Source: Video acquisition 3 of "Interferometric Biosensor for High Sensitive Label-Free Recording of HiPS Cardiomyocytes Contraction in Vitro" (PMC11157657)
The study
The authors grow a monolayer of cardiomyocytes derived from human induced pluripotent stem cells on a thin silicon nitride membrane carrying an array of square gold mirrors. The membrane is the upper face of an optical cavity, used to record the cells' mechanical activity without labelling them.

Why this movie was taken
The caption gives no description. The frames look like a greyscale bright-field view of the culture on the device, taken to image the cells themselves. The regularly spaced black squares are the opaque gold pads, each about 30 µm wide according to the text; the area between them is transparent membrane with cells. No fluorescent marker is apparent. Single panel, 99 frames, 512 by 512 pixels; no clock or scale bar is printed and the frame interval is not stated. Whether the culture is spontaneous, electrically paced or drug-treated is not stated.
Question the movie was meant to answer (inferred): what can be seen of the cells between the pads, and do they or the pads move over time, where and in what pattern?

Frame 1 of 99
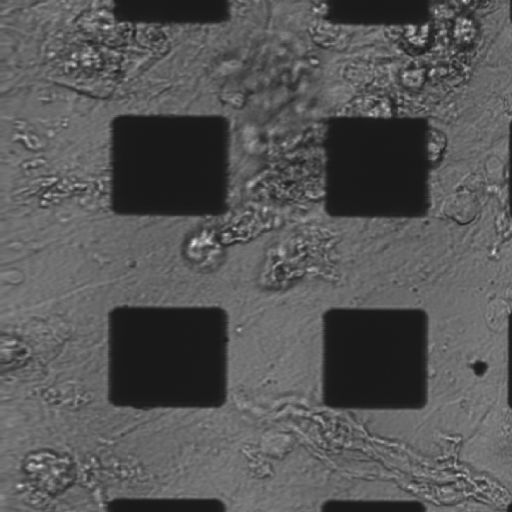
This culture is a sheet of human iPSC-derived cardiomyocytes spread over a thin silicon nitride membrane. In such cells generally, an action potential opens L-type calcium channels, the entering calcium releases more from the sarcoplasmic reticulum, and myosin pulls on actin until calcium is pumped away. Gap junctions pass excitation between neighbours, while adhesions transmit the force to the substrate. The experiment asks whether that pull shows as movement of the cells, or of the gold pads beneath them.

The cells are unevenly organised here. Broad, nearly featureless stretches between pads are probably very flat, spread cells, or membrane thinly covered by them, with faint oblique lines suggesting aligned cell edges or fibres. Granular, strongly refracting material has gathered into thicker mounds, notably between the two upper pads, where part of the mass is blurred and so probably lies above the focal plane. Rounded, bright bodies beside it could be poorly attached or dying cells. Near the lower pads, a long ridged strand runs obliquely, perhaps a bundle of elongated cells along which tension could act.

Contrast comes only from refraction, so sarcomeres and cell identity remain unresolved, and non-myocytes may be present. One frame cannot show whether the cells are contracted or relaxed, or beating at all.

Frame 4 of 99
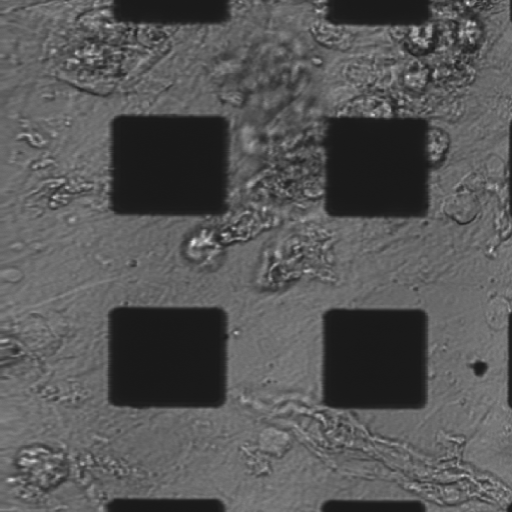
The cell sheet is deforming abruptly, very probably in one phase of a beat. By frame 4, cells left of the upper pad have shifted toward it by about 1 to 1.5 µm (judged against the roughly 30 µm pads), while the mound low on that side has moved about 2.5 µm away from the pads and toward the upper row. Opposed directions with stationary pads rule out stage drift and suggest shear within a mechanically linked layer.

At frame 3 the lower tissue has moved and the upper tissue has not. Each image seems to be recorded line by line from the top, so this order need not mean that the lower cells were excited first.

Some regions shorten and probably stretch or drag others, so the granular mounds may be passive markers rather than force generators. A line below the lower-left pad fades, perhaps as a fold flattens or leaves focus. The rounded bodies above the upper-right pad shift by about 1 µm, so they are at least tethered to moving tissue; the ridged strand moves about half that, and the central mass little so far.

Without a return stroke, contraction cannot be distinguished from relaxation. Steady pads exclude only visible sideways motion; the nanometre-scale vertical deflection an interferometer detects would not show here.

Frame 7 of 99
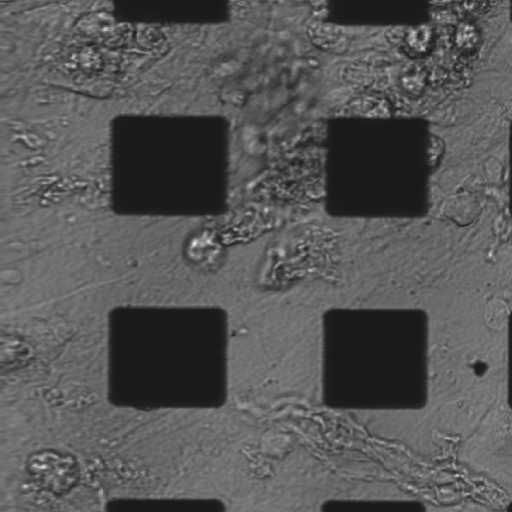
The sheet is partway through its return, which identifies the earlier shift as one half of a reversible deformation, as expected of a beat rather than cell migration. Regions are at different stages. Cells left of the upper pad moved slightly further at frames 5 and 6, then snapped back by about 1.5 µm within one frame and are close to their starting place. The mound near the lowest pad moves inward by about 3 µm over three frames and overshoots its frame 1 position by roughly 1.2 µm. The rounded body beside the upper-right pad is now at its largest shift so far, about 1.5 µm toward the lower row and partly behind the pad.

Tissue that has relaxed is compliant, so cells still contracting elsewhere could pull it past its resting place; that would explain the mound's overshoot, but is a guess. The snap beside the upper-left pad is as fast as its first stroke, so here recovery is not simply the slow decay expected if calcium removal and cross-bridge detachment set the pace everywhere.

The oblique line below the lower-left pad reappears and is at its clearest while the surrounding tissue is pushed inward, as a fold under compression would be. The pads stay fixed laterally. The central mass, after shifting about 0.7 µm toward the upper row, is nearly back.

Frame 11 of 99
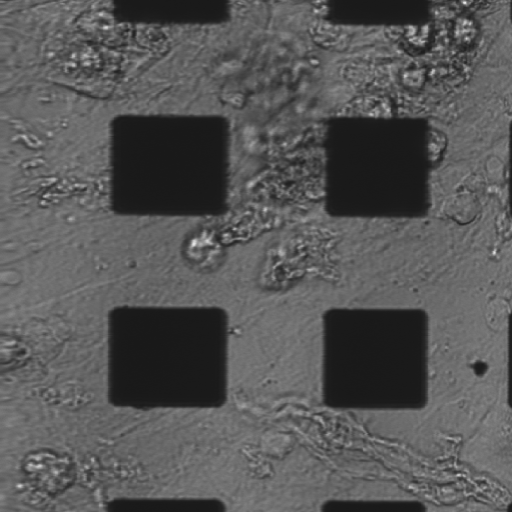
The sheet finishes its recovery quickly and then holds still, which is probably the rest between beats. Most of the movement falls between frames 7 and 8: the rounded body beside the upper-right pad slides about 1.5 µm back toward the upper row and out from behind the pad, with the cells around it, while the mound near the lowest left pad gives up its inward overshoot, moving outward by about 1.2 µm. As the last contracting regions let go, their cross-bridges detaching, the tissue they had pulled springs back.

The mound's inward position was therefore not its resting one. It was probably dragged there by neighbours that relax later, or rebounded elastically.

From about frame 9 little moves, and the layout matches frame 1 to within a fraction of a micrometre. The sheet has thus returned to the state it held before the stroke, which favours relaxation over a sustained contraction, although sarcomere length is not visible. The pads remain fixed laterally.

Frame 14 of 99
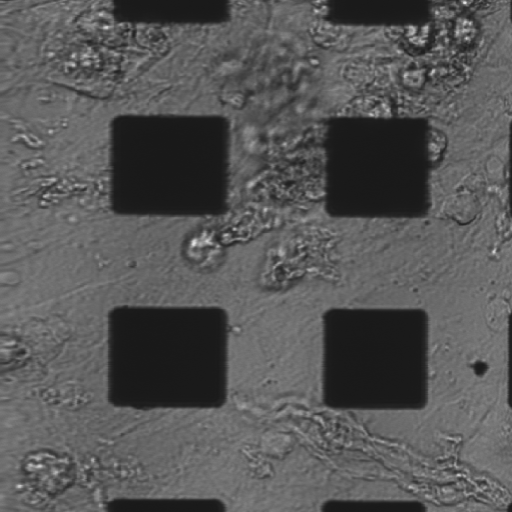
The sheet stays at rest: the cells beside the upper-left pad, the mound near the lowest left pad, the central granular mass and the ridged strand all hold the positions they had at frame 11. The quiet period now runs from about frame 9 to frame 14, which favours the pause between beats over a held contraction. In resting cardiomyocytes generally, cytosolic calcium is low, few cross-bridges are attached, and the layer sits where its passive elasticity and its adhesions balance. A prolonged contraction is still not excluded, because neither calcium nor sarcomere length is visible.

The only hint of movement is a tiny refracting body beside the lower-left pad, which shifts by roughly half a micrometre while the cell surface around it stays still. It is probably a loosely tethered particle or bleb jostled by the fluid, so it says nothing about contraction.

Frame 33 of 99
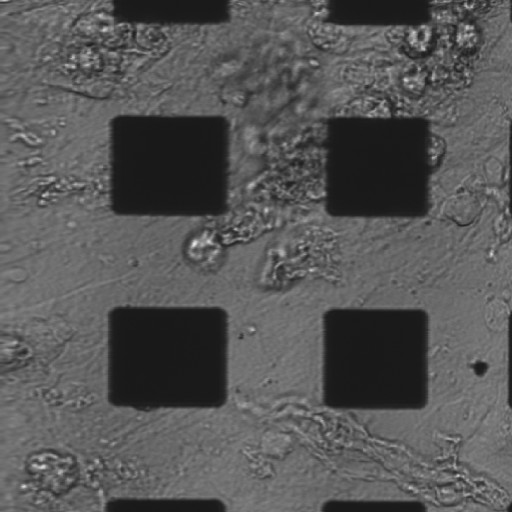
The sheet has beaten once more and is finishing a further beat, both starting from the layout held at frame 14, which supports reading that plateau as the pause between beats rather than a sustained contraction. The first stroke begins at frame 16 and the cells settle by about frame 22; they stay quiet until frame 28, and the next stroke begins at frame 29. The current state closely resembles frames 7 and 20, giving a beat interval of about 13 frames; regularity fits intrinsic pacemaking or external pacing equally.

At frame 33 the rounded bodies around the upper-right pad sit about 1 to 1.5 µm closer to the lower row, one partly behind the pad, while the lowest left mound lies about 1 µm inward. Cells beside the upper-left pad are already near rest. Regions therefore relax out of step, through different contraction durations or stiffness, or passive dragging.

The repeated resting layout indicates elastic recovery without obvious remodelling. The tiny body by the lower-left pad lies about 4 µm further away than at frame 14, having moved about 1 µm by frame 20, so it is probably loose.

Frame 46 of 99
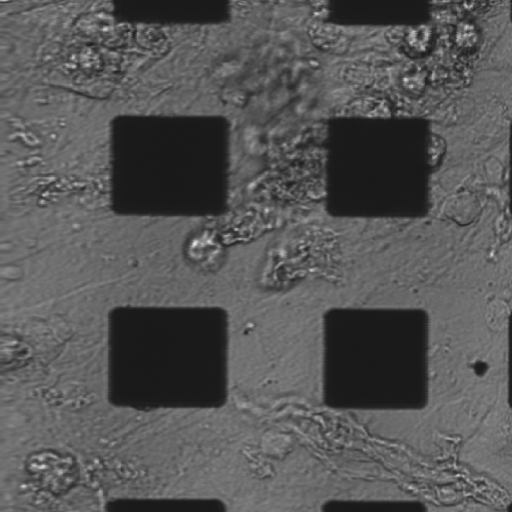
The cardiomyocyte sheet has completed another beat interval and returned almost exactly to its frame 33 configuration. After relaxing by about frame 35 and staying quiet to frame 41, the cells deform again at frame 42. By frame 46 the lowest left mound again lies about 1 µm inward, while the rounded body is still partly tucked behind the upper-right pad. This supports the 13-frame interval, though not its source.

The uneven recovery also repeats, so it probably reflects a stable pattern of contraction duration, stiffness or attachment rather than chance twitching. Around frames 43 to 45 the blurred upper part of the central mass shifts by about 0.7 µm and briefly changes texture, then recovers; it may be tilting or shifting in depth as the layer beneath pulls.

Only loose material fails to reset: an oval body at the far-left margin has shifted by about 1.5 µm, and two particles beside the lower-left pad have drawn together, probably stirred by beating or fluid motion. The pads and the sheet's organisation are unchanged, so remodelling or detachment is not evident.

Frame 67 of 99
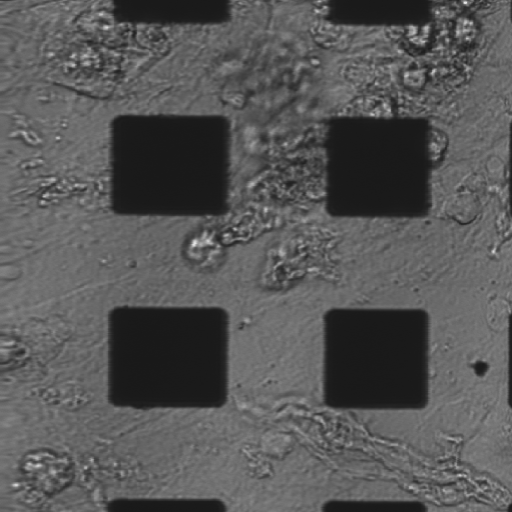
The cardiomyocyte sheet has reached the end of a pause, having completed another contraction-relaxation cycle, and the next beat is just starting. The previous stroke appeared between frames 54 and 55, about 13 frames after the one at frame 42, and the tissue was back at rest by about frame 61. Recovery is not uniformly slower than the onset: cells beside the upper-left pad snap back at least as fast as they were pulled in, while the lower-left mound swings inward before settling. Cross-bridge detachment as calcium is cleared probably sets the timing, but tension between neighbours shapes each region's path.

At frame 67 the lowest left mound already lies about 0.5 µm outward of its resting place, while all the tissue higher up, including the rounded body by the upper-right pad, is still. This apparent lead probably comes from recording each image line by line from the top, so it does not show that the beat begins there.

The blurred upper part of the central mass changed texture again around frames 56 to 58 and recovered. The two particles beside the lower-left pad have shifted about 2 µm without returning, as loose debris would. Pads and attachments look unchanged; the steady interval still cannot separate intrinsic from external pacing.

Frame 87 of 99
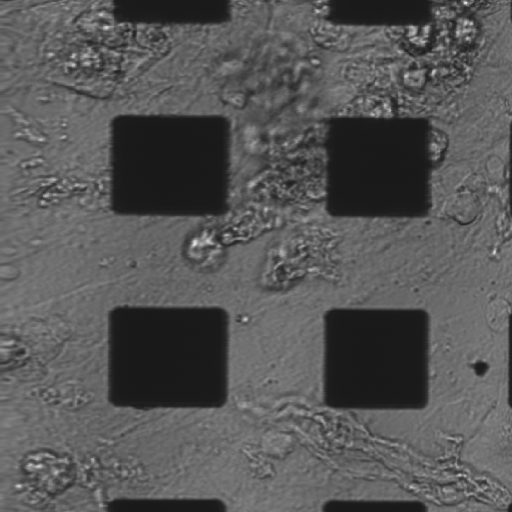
The cardiomyocyte sheet has gone through two further beats and is back at rest. The stroke just beginning at frame 67 involves the whole sheet by frame 68 and is over by about frame 74; the cells stay quiet to frame 79 and shorten again from frame 80, settling by about frame 86. The strokes follow each other by 12 to 13 frames, so the rhythm holds.

Neighbouring regions again recover out of step. The blurred central mass is most displaced at frames 82 and 83 and has largely recovered at 84, when the rounded body beside the upper-right pad is tucked furthest behind it and the lowest left mound swings furthest inward. Cells left of the upper-left pad are also partly back by then. Tissue that stays contracted longer probably pulls on neighbours that have already relaxed, though passive tugging of a tethered body would also lag. By frame 87 the body has re-emerged and the mound is back at its resting place.

Granular material beyond the upper-left pad is more drawn out than at frame 67 and already looks so at frame 74, so it may be loosely held. The two particles by the lower-left pad have also rearranged. Pads and main cell masses keep their layout, without visible detachment.

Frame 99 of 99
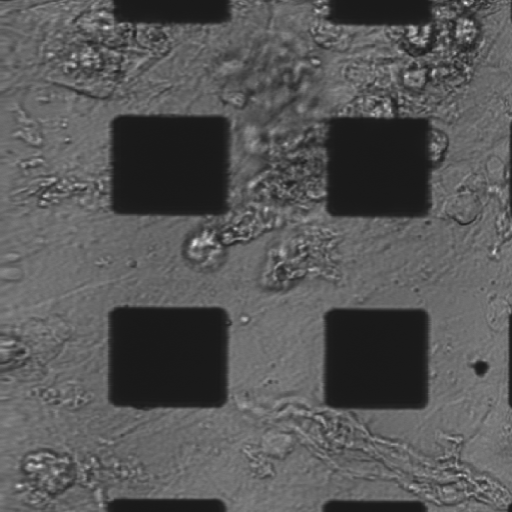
The cardiomyocyte sheet contracts once more and has all but completed its recovery as the movie ends. At frames 91 and 92 the cells are at rest. By frame 93 the lowest left mound has jumped about 2 µm outward and the line below the lower-left pad is fading; the line stays faint to 95, returns at 96 and is most distinct at 97, when the mound has swung inward past its resting place. If this fast stroke is shortening, the line is probably a fold or cell edge that flattens when the local tissue is stretched outward and sharpens when it is squeezed inward, rather than a sign of rising tension.

The stroke comes about 12 to 13 frames after the previous one, and the sheet at frame 99 nearly matches frame 87. Such repeatability suggests stable excitation, calcium cycling and elastic recoil over the recording, with pacing still unknown.

Only loosely held material fails to reset: one particle separates from its partner and ends against the lower-left pad, roughly 2–3 µm away, while granular material beside the upper-left pad changes shape again. The pads show no sideways movement with the beat.

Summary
The cardiomyocyte sheet beats as one mechanically linked layer. In such cells generally, excitation spreads through gap junctions, calcium rises, and myosin shortens the sarcomeres until calcium is cleared and elasticity restores the layer. The movie holds eight beats, starting near frames 3, 16, 29, 42, 54–55, 67–68, 80 and 93. Their spacing averages about 12.8 frames, with roughly six frames of movement and seven of rest.

Each beat repeats the same pattern. Cells left of the upper-left pad are pulled about 2 µm toward it and snap back first. The lowest left mound goes outward, arcs toward the upper row, swings inward past its resting place and then settles, so its inward phase may be a pull from neighbours still contracting. The upper-right cells shift furthest toward the lower row late in the beat. By frame 99 the attached tissue has returned close to its frame 1 layout, without visible detachment. Pacing is unknown.

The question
The movie answers this partly. Flat cells, granular mounds, rounded bodies and a ridged strand are visible between the pads, though cell types and sarcomeres are not. The cells clearly move: attached tissue shifts by about 0.7–2.7 µm and recovers, in a regular rhythm. The pattern is uneven, strongest around the lowest left mound, then beside the upper-left pad and around the upper-right rounded bodies, and weaker, under 1 µm, in the central granular mass and much of the ridged strand. The pads show no obvious sideways movement with the beat; they share only a slow drift of a fraction of a micrometre. Vertical nanometre deflection cannot be judged here, nor can beats per minute without a frame interval.

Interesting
1. Regions start together but recover out of step. Lower tissue seems to lead at frames 3 and 67, but the boundary between moving and still tissue lies at nearly one height across the field and changes height from beat to beat, as line-by-line recording would produce. Allowing for that, most regions start within about 0.3 frame. Conduction at about 9–11 cm/s, measured in other iPSC cardiomyocyte monolayers (PMC7844414), would cross this field in about 2 ms. Cells beside the upper-left pad still recover nearly a frame before the lower-left mound and upper-right cells. The recovery difference is fairly certain; its cause (contraction duration, stiffness or dragging) is not. Fast calcium or voltage imaging with displacement mapping would help.

2. The central mass and much of the ridged strand move only a third to a half as far as the most mobile tissue. They could be non-myocytes, dead material, or myocytes held nearly isometric. The lower motion is fairly certain, identity is not. Staining for troponin and vimentin, plus traction or interferometric maps, would test this.

3. Particles by the lower-left pad and granular material left of the upper-left pad rearrange without resetting. Beating may stir loose debris, or some granular material may be blebbing cells. Loose particles are likely; the rest is a guess. Stopping contraction with blebbistatin and adding a viability dye would help.

